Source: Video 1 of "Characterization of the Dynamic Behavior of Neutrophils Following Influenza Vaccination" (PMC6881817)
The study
The authors inject UV-inactivated influenza virus (strain A/PR/8/34) into the footpad of mice and use intravital two-photon microscopy, with other methods, to study how neutrophils behave in the draining popliteal lymph node.

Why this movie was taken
It is part of the description of how neutrophils enter the node. It is a 4D two-photon recording in the lymph node of a living LysM-GFP mouse, shown as one panel. Green is LysM-GFP, which the authors use to show neutrophils (it can also mark other myeloid cells). Red is Rhodamine B isothiocyanate-dextran injected intravenously to label blood vessels; the paper does not say what red signal outside vessels is. A circle and arrowhead in some frames were added by the authors, and the caption also mentions a dashed line along the vessel. Scale bar 20 µm. The printed clock runs from 0:00 to 78:04, probably min:s; the frame interval and the start time relative to vaccination are not stated for this movie.

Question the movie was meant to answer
Where are the green cells relative to the labelled blood vessels, and does this change over time?

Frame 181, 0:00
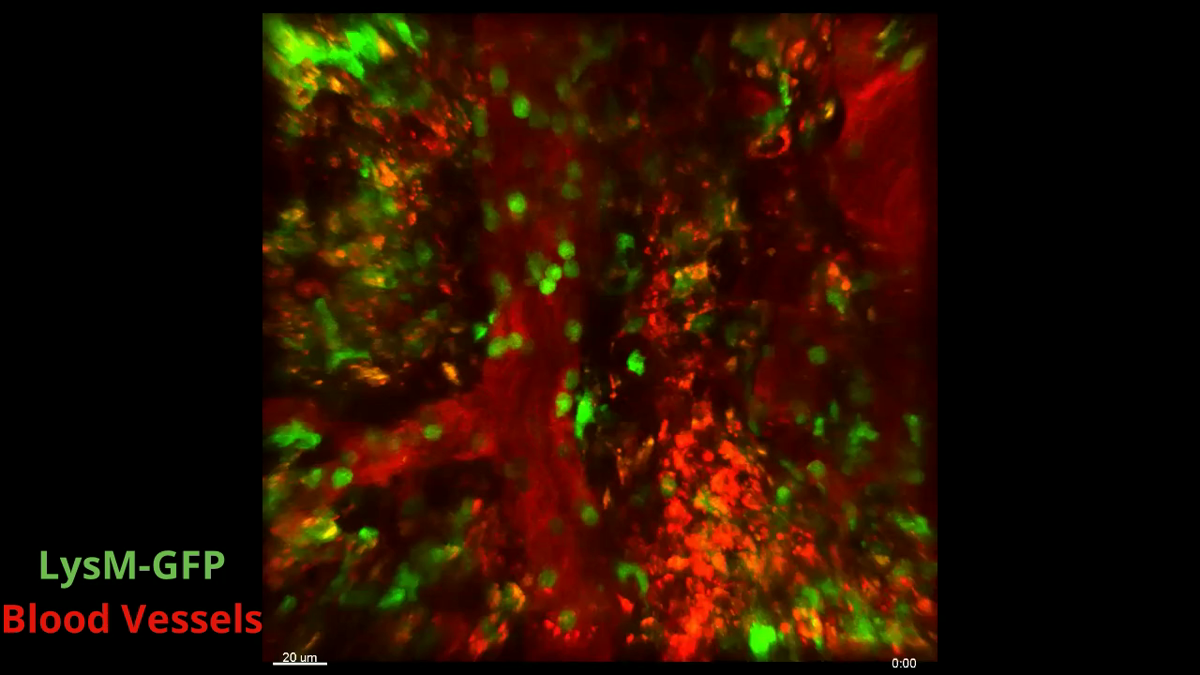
In a lymph node draining a vaccine site, neutrophils are normally sparse, but inflammatory signals can recruit them from blood. In other inflamed tissues, they roll on selectins on activated venular endothelium, arrest through integrins, crawl and then squeeze across the wall; in lymph nodes they can also arrive by lymph. Here the inactivated virus provides the stimulus, and the movie asks where LysM-GFP cells sit relative to perfused vessels and whether that changes.

At the start, LysM-GFP cells already occupy both compartments. Dextran fills a vessel roughly 40 µm wide with a side branch, probably a venule. Many round cells, about 7–8 µm across as expected for neutrophils, lie over its lumen or along its edges, some in small clusters. Their crisp outlines suggest slow or arrested cells, since fast-flowing ones would smear or be missed, but one frame cannot prove adhesion, and depth overlap could place some above or below the vessel.

Outside, GFP cells are more irregular or elongated, as expected of migrating neutrophils, though some may be resident myeloid cells. The granular dextran signal beside the vessel is probably tracer taken up by macrophages, some of them GFP-positive; leaked tracer or autofluorescence could also contribute.

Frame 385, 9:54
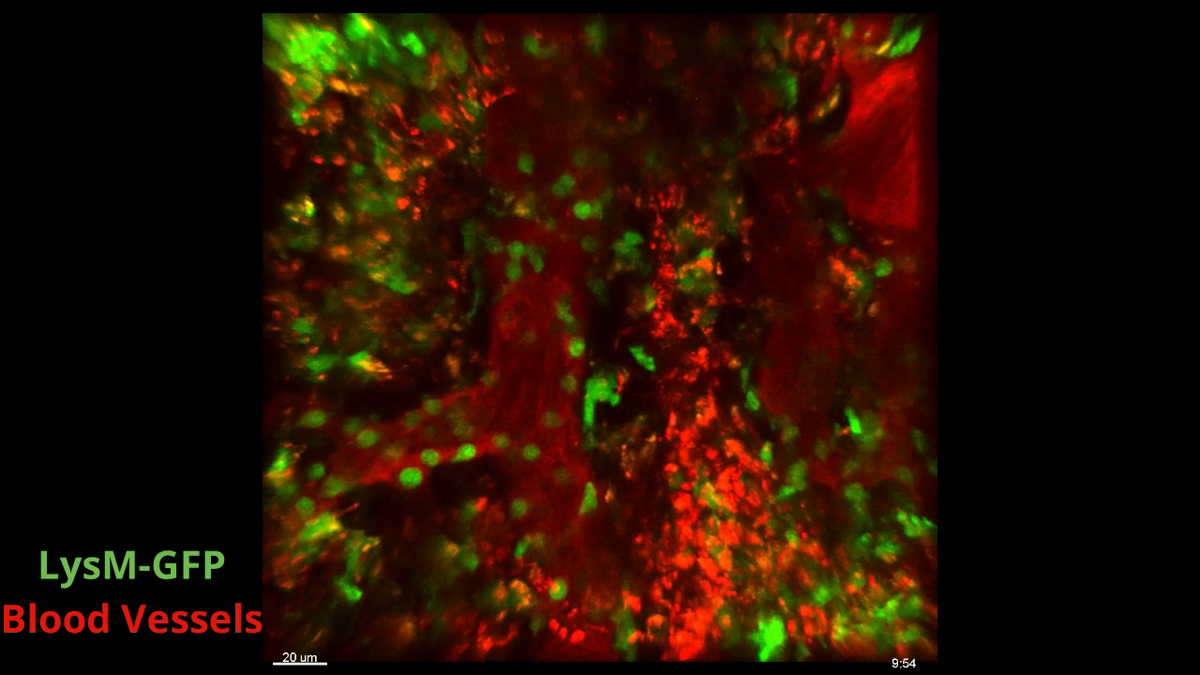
LysM-GFP cells keep exchanging along the vessel wall, yet some stay long enough to count as crawling or arrested. Most shift position within a minute or two. One bright round cell can be followed: it creeps about 14 µm along the main vessel's wall toward the branch point in roughly four minutes, then holds just below it until nearly 9 min and is gone by 9:54. That fits integrin-dependent crawling followed by firm arrest, and is far too slow for free flow.

Visible round cells in the side branch rise from about four to eight. Several line up along its lower edge, where one cell or another sits almost continuously from about 2 min, sometimes bulging past the bright dextran rim; flow or local adhesion molecules may favour capture there.

Outside, an irregular GFP cell hugs the main vessel throughout, reshaping without leaving; it could be a perivascular macrophage or a recently emigrated neutrophil. No cell can be followed crossing the wall, so recruitment into tissue remains unproven. Dimming of the upper vessel may be a focus shift, making cell counts there unreliable.

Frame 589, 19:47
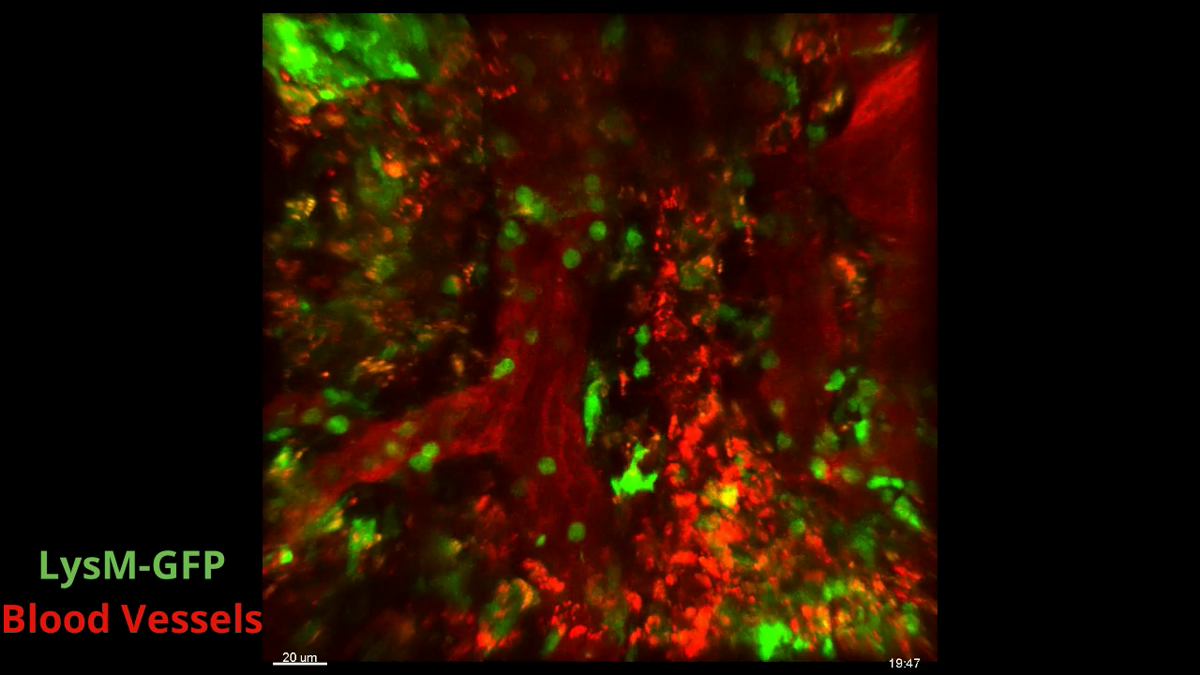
Round LysM-GFP cells continue to turn over in the vessel rather than simply building up; the side branch holds about eight near 10 min and about six at 19:47. The row along its lower edge has largely broken up by about 11 min, although a bright cell still sits there at almost 12 min. This edge therefore holds cells for minutes and then lets them go, as expected of reversible adhesion.

In the tissue, a strongly GFP-positive cell becomes visible by about 16 min in the gap between the main vessel and the dextran-laden cells. It then brightens and remodels its branched protrusions, showing active actin-driven motility. It probably crawled up or down into the imaged depth, and no exit from the vessel is seen. A neutrophil or another myeloid cell would fit. The perivascular cell draws in its side process and becomes a spindle, still against the wall.

The dense GFP patch at the upper-left tissue edge also expands, possibly through local gathering, though focus drift could contribute.

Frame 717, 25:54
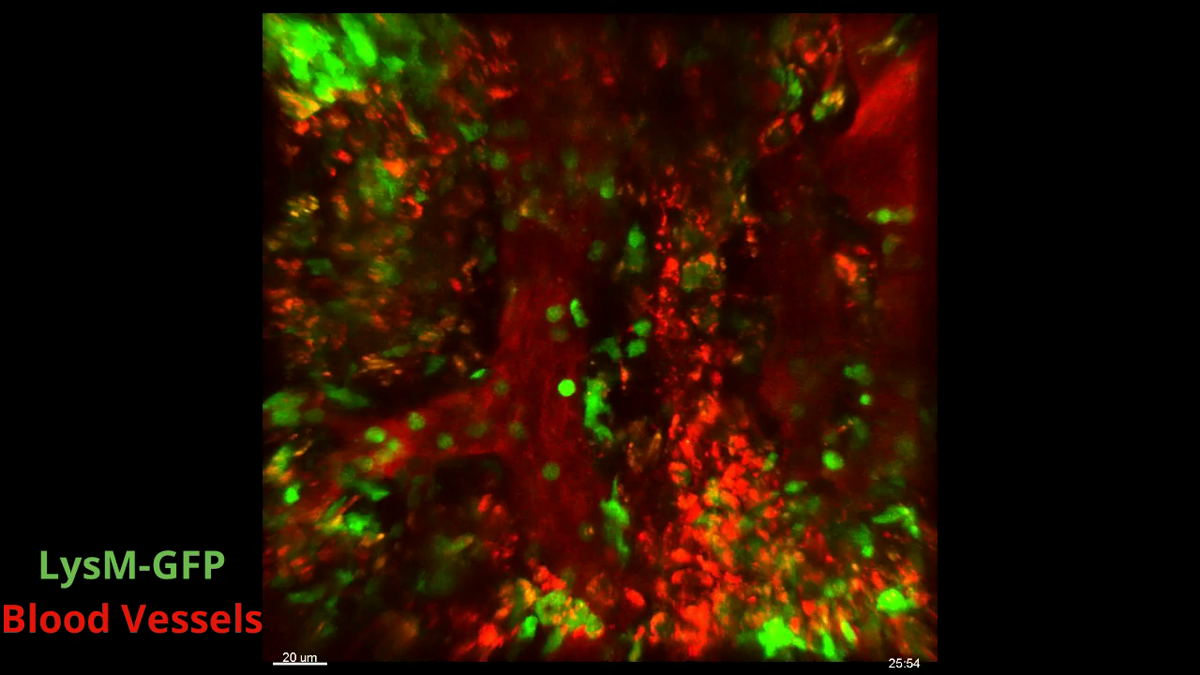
At least one vessel-associated LysM-GFP cell now behaves like a crawling neutrophil. An elongated cell appears at the main vessel's edge, on the side facing the dextran-laden cells, by about 24 min. It moves nearly 20 µm toward the branch point in two minutes, about 10 µm/min. That fits integrin-dependent crawling and is too slow for free flow. A very bright cell slightly downstream is pointed at about 25 min and round at 25:54 but hardly displaced, suggesting brief arrest.

Round cells line up again along the lower part of the side branch from about 21 min, clearest at 25 min. The row's leading cells creep toward the main vessel at only about 5 µm/min, so they are held by the wall rather than carried by flow, and this stretch looks like a recurrent capture site. The row has partly dispersed by 25:54.

In the tissue, the branched cell rounds up, re-extends protrusions, then stretches beside the vessel and dims, probably migrating partly out of the imaged depth. The perivascular cell broadens but holds its place. Neither is seen crossing the wall.

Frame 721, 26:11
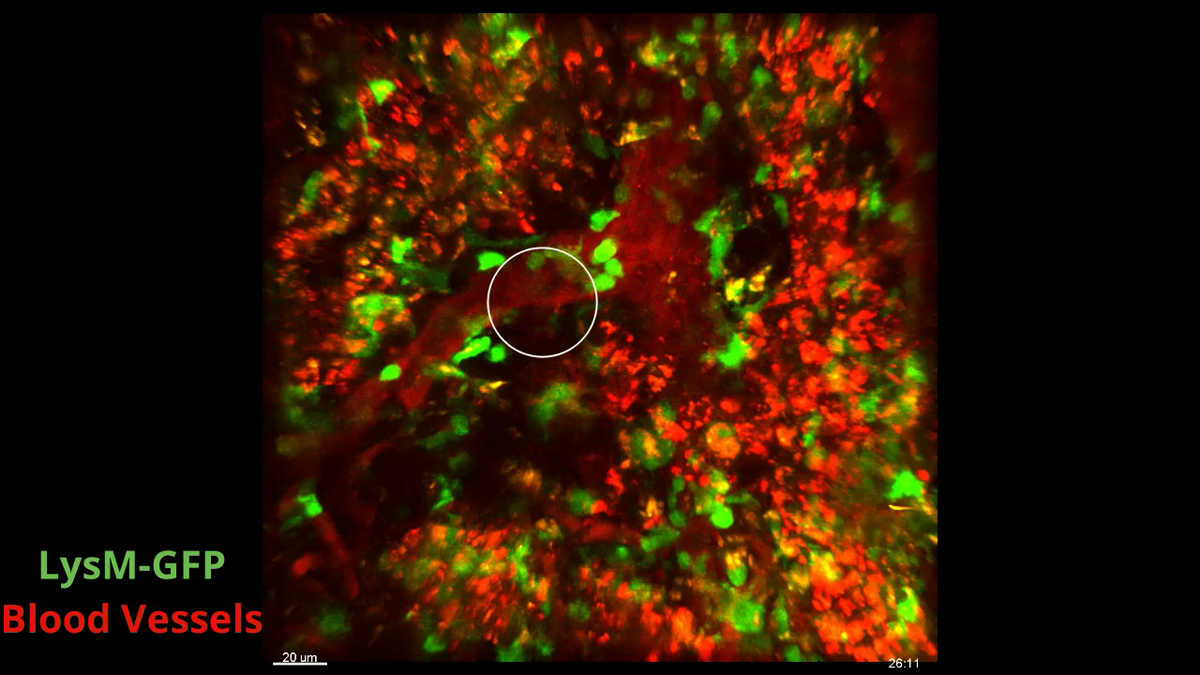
LysM-GFP cells here cluster closely around a vessel junction, but this cannot be read as 17 seconds of recruitment. The view has jumped sideways by about 70 µm and probably to another depth. The tissue is not new: the main vessel, its side branch and the belts of dextran-laden cells line up with those seen before. The perivascular cell and the branched cell beside the main vessel probably reappear too, but round luminal cells cannot be matched and the real time gap is unknown.

Four or five bright GFP cells crowd the mouth of the side branch, probably neutrophils held at the endothelium, though cells just outside could overlap it. An elongated cell and a rounder neighbour lie along the branch's opposite edge, apparently perivascular; whether they came through the wall is unknown. The authors' circle falls on the lower edge of this branch, at or beside the place where round cells lined up before the jump, so a capture site may also be where an event follows.

In the tissue, rounded cells about 12–15 µm across carry both GFP and dextran. They look too large for typical neutrophils and are probably macrophages that took up tracer, supporting the earlier uptake interpretation.

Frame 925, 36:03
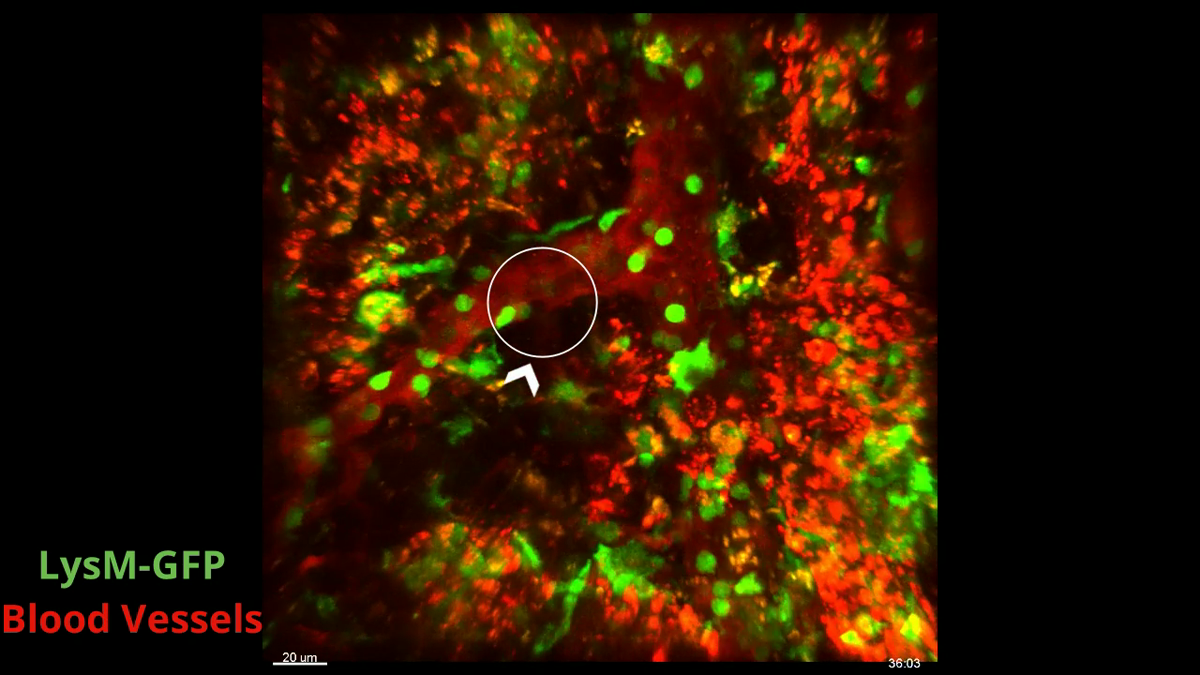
LysM-GFP cells around the junction show rapid turnover, slow crawling and prolonged retention side by side. The crowd at the mouth disperses within about 90 seconds, so most of its cells were only briefly held. One pear-shaped GFP cell, or successive cells, stays at the upper corner for the full ten minutes, consistent with firm integrin-mediated adhesion, though it could lie just outside. A separate spindle cell beside it follows the branch's upper edge and brightens.

Inside the circle, one round cell barely moves from about 30 to 32 min, then apparently travels some 25 µm to the branch mouth within three minutes and stops again. Another crosses the lumen to the lower edge, about 11 µm in under a minute, and is pointed there at 36:03. It may be starting to crawl or probing for an exit, but its body is not yet clearly outside the dextran-filled lumen. The perivascular pair reshapes and dims nearby without an observed crossing.

Beside the main vessel, a large GFP cell or tight cluster, probably the branched cell seen before the jump, stretches to about 30 µm and contracts with a net shift of only about 15 µm. The large dextran-laden GFP cells stay put, supporting resident macrophages.

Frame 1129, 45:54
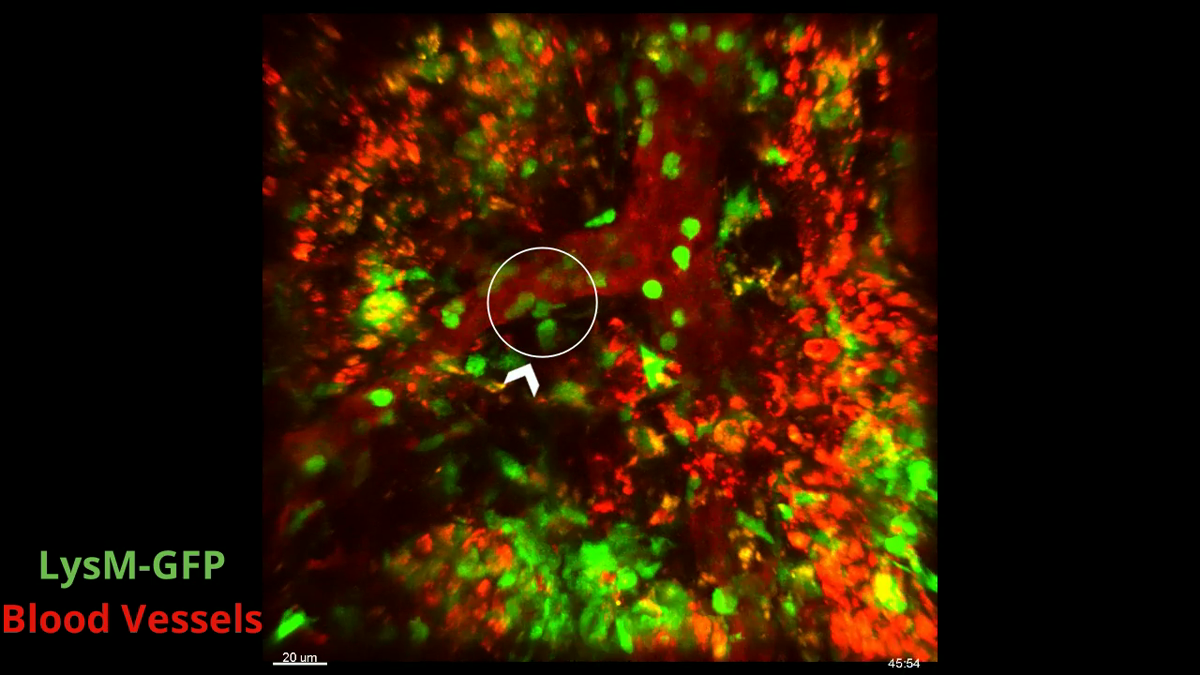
A neutrophil now very probably leaves the blood at the circled site. At 40:06 a LysM-GFP cell on the branch's lower edge puts a dim tip into the dextran-free space. By 40:41, as four or five cells bunch there, a rounded part outside is joined to the bunch by a narrow neck. By 41:16 it is free, with a speck of dextran at its rear, and it moves on toward the cells by the arrowhead. This tip, neck and body sequence in about 70 seconds fits diapedesis. A second hourglass-shaped cell or pair straddles the edge near 44 min, and at 45:54 one rounded cell lies just outside while another at the wall sends out a thin process. Successive cells using one spot fits a local exit site, perhaps with loosened junctions or local chemokine. The endothelium is unlabelled and depth overlap remains possible.

Deeper in the tissue, GFP cells gather among dextran-laden cells: their share of the patch roughly doubles between 40 and 44 min while the dextran-laden landscape stays steady. This is probably an early swarm, as described in lymph nodes after bacterial vaccination (PMC4401519). It begins as cells exit, but no path links the two. The large GFP cell beside the main vessel stretches, then becomes branched, still local.

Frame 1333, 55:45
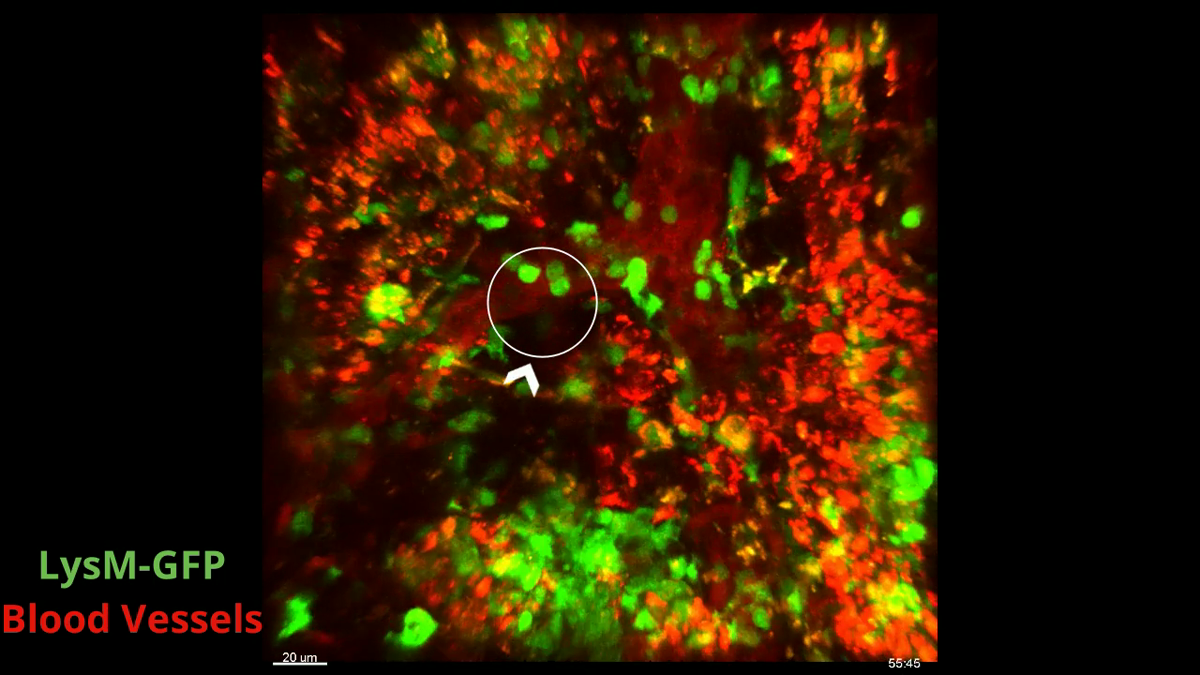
Traffic at the circled wall now appears to run backwards as well as outward. A rounded LysM-GFP cell about 5 µm outside the lumen at 46:30 slides along the edge and by 49:50 lies about 5 µm inside it, where dextran signal coincides with its body. This resembles reverse transendothelial migration, reported for neutrophils in inflamed cremaster venules (PMC4504024), although replacement by a luminal cell or a change in depth cannot be excluded. Beside it, a thin elongated cell glides along the outer edge toward the junction. The space just outside the wall is nearly empty at 55:45. Irregular, branched GFP cells stay beside the arrowhead from about 47 min and could include emigrants. Round cells keep passing or briefly lining the wall inside the branch, so continued supply does not ensure continued exit.

The large GFP cell beside the main vessel relocates about 25 µm to the junction's lower corner between 47 and 49 min, stretching across both positions on the way. There it spreads protrusions and trails a long process, suggesting amoeboid migration toward the vessel. Entry into the lumen is not seen.

The deep GFP-rich patch stays dense but hardly grows until about 54 min, so the gathered cells persist; a small rise near 55 min coincides with a slight shift of the view.

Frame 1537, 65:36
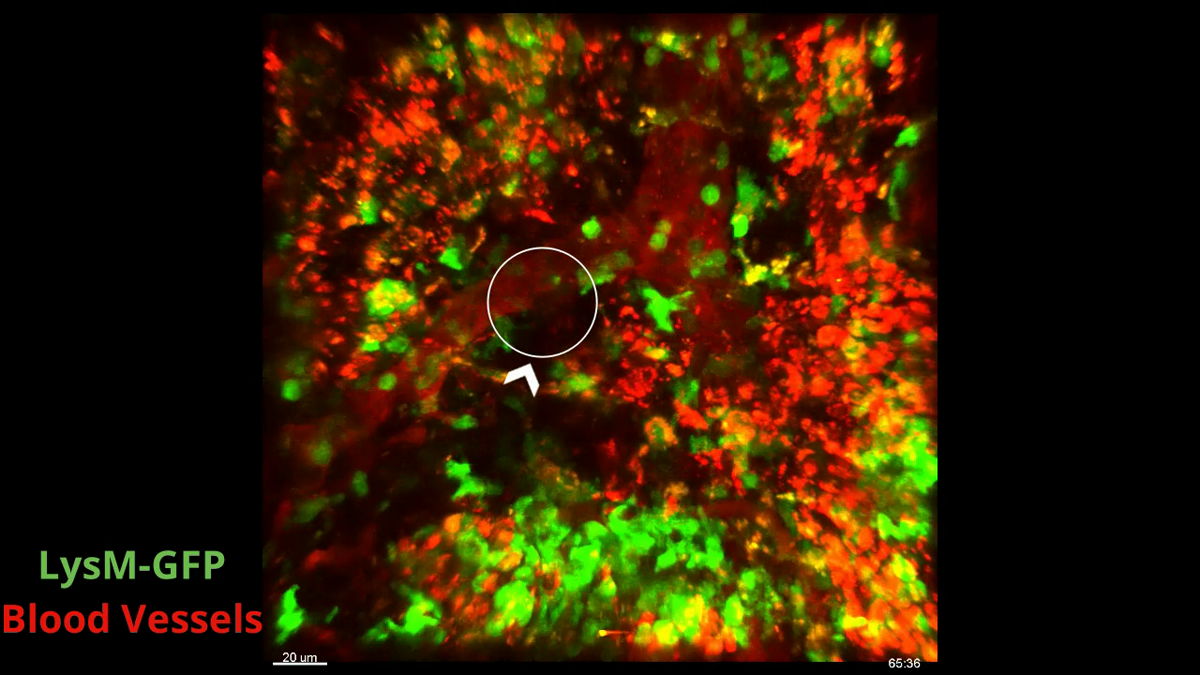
LysM-GFP cells return to the tissue side of the circled wall, so this stretch is used repeatedly. Irregular cells lie in the dextran-free space just below the lumen by about 57:30, and two or more stretch, shorten and shift along the wall until about 64 min. By 65:36 only dim remnants are left. These are probably emigrated neutrophils crawling along the vessel before moving deeper, but cells could also have come from the tissue, since no crossing is resolved. Round cells pass through the branch meanwhile, and it is almost clear of them at the end.

The large cell at the junction corner throws out protrusions, contracts and becomes star-shaped, yet shifts only about 10 µm: it now seems to be probing locally, perhaps held by adhesion.

The deep GFP-rich patch resolves into many bright, separate cells and spreads sideways from about 60 min. GFP cells come to cover about half of it, up from roughly two fifths, while the dextran signal there changes little. Further myeloid gathering is the likelier reading, as in a growing swarm, though a focus shift could sharpen it too.

